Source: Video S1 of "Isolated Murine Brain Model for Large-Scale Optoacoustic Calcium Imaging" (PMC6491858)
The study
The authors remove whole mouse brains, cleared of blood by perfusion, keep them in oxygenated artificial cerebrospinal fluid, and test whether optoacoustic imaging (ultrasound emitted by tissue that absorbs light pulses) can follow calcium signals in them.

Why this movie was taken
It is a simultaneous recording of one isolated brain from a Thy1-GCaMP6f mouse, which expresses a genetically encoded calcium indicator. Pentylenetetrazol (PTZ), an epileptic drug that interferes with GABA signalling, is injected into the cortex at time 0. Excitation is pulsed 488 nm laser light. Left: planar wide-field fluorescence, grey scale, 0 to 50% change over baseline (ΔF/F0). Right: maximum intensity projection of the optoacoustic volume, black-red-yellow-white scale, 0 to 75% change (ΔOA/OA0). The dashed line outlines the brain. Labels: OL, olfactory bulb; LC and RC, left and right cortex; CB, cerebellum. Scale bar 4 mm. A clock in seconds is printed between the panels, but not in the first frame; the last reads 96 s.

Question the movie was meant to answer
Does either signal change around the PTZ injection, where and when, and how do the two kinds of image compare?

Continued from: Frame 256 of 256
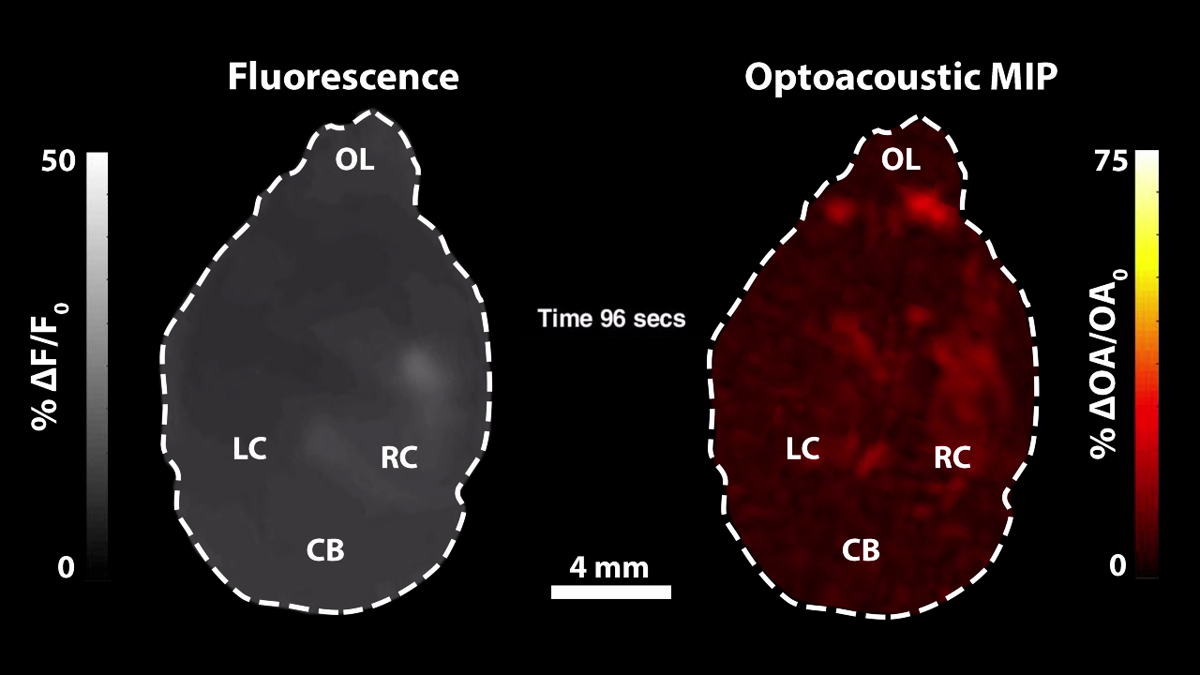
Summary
In this isolated brain, PTZ should block GABA-A receptors, letting excitatory neurons fire and load GCaMP6f with calcium. Fluorescence mainly reports superficial cells; optoacoustics may also reach deeper ones. For about 8 s after injection, fluorescence at the injection site showed no clear response. At 8–9 s the optoacoustic signal roughly doubled over the whole brain, most strongly around the midline and right cortex, levelled off at 10–12 s and mostly faded by 20 s. Fluorescence took no step, so displacement or a measurement change shared by the whole brain is likelier than firing.

A slower response followed in the right cortex. A dark focus there brightened steadily from about 9 s, matched its surroundings at 17 s and became a bright spot that reached the top of the 50% scale at 45–55 s, while an optoacoustic core about 3 mm long reached 55–60% at 46 s. Disinhibited pyramidal cells probably held raised calcium. The optoacoustic core declined unevenly, with a sharp, partly shared drop at 70 s. The spot fell to about 20% by 82 s; the cortex around and behind it rose briefly near 90 s, and the spot ended near 20%. No lasting spread reached the left cortex.

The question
The movie answers partly. Both signals change after injection, and they agree best in the right cortex at about 22–73 s, clearest in frame 137 (46 s). Frame 80 (22 s) shows the beginning, frame 201 (73 s) the joint decline and frame 256 (96 s) the residue. Fluorescence is smoother and more localised, though scattering, depth and clipping limit it; optoacoustics shows a broader patch whose fluctuations are often shared with the background. They disagree in frame 48 (9 s), where only optoacoustics surges, and at the olfactory foci, which were present before PTZ. A maximum projection hides depth, and without electrical recording or a vehicle injection, neuronal firing cannot be separated from injury, swelling or movement.

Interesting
First, the right cortical response builds over tens of seconds yet stays local. It starts at the very place that was dark before injection, without a step when the injection caption ends. Limited PTZ diffusion, surviving inhibition outside the focus or weakened long-range connections could confine it. I am moderately confident in the confinement, less so in its cause. Vary the dose, add bath PTZ, and record electrically in both hemispheres.

Second, a fluorescent wedge at the posterior midline starts slightly dark, begins brightening in the seconds before injection and outlasts much of the cortical response. Its early start argues against PTZ as the trigger and for drift or tissue movement, though later firing in posterior cortex or exposed midbrain could add to it. Confidence in a neuronal origin is low. Compare vehicle injection, block firing with tetrodotoxin, and use a calcium-insensitive fluorophore to detect movement.

Third, a faint bright patch in fluorescence, led by a dimmer one, crosses from anterior left cortex to the injection site between about 21 and 35 s. From 28 s, optoacoustic foci take a nearby path toward the posterior midline at about 0.5 mm/s and break up there at 33–35 s. Those speeds suit an ictal wave, but the leading dimming, the imperfect overlap and the direction toward the injected side suit moving fluid or tissue better. I hold this with low to moderate confidence. Depth-resolved volumes with electrodes, repeated in GCaMP-negative brains, would test it.

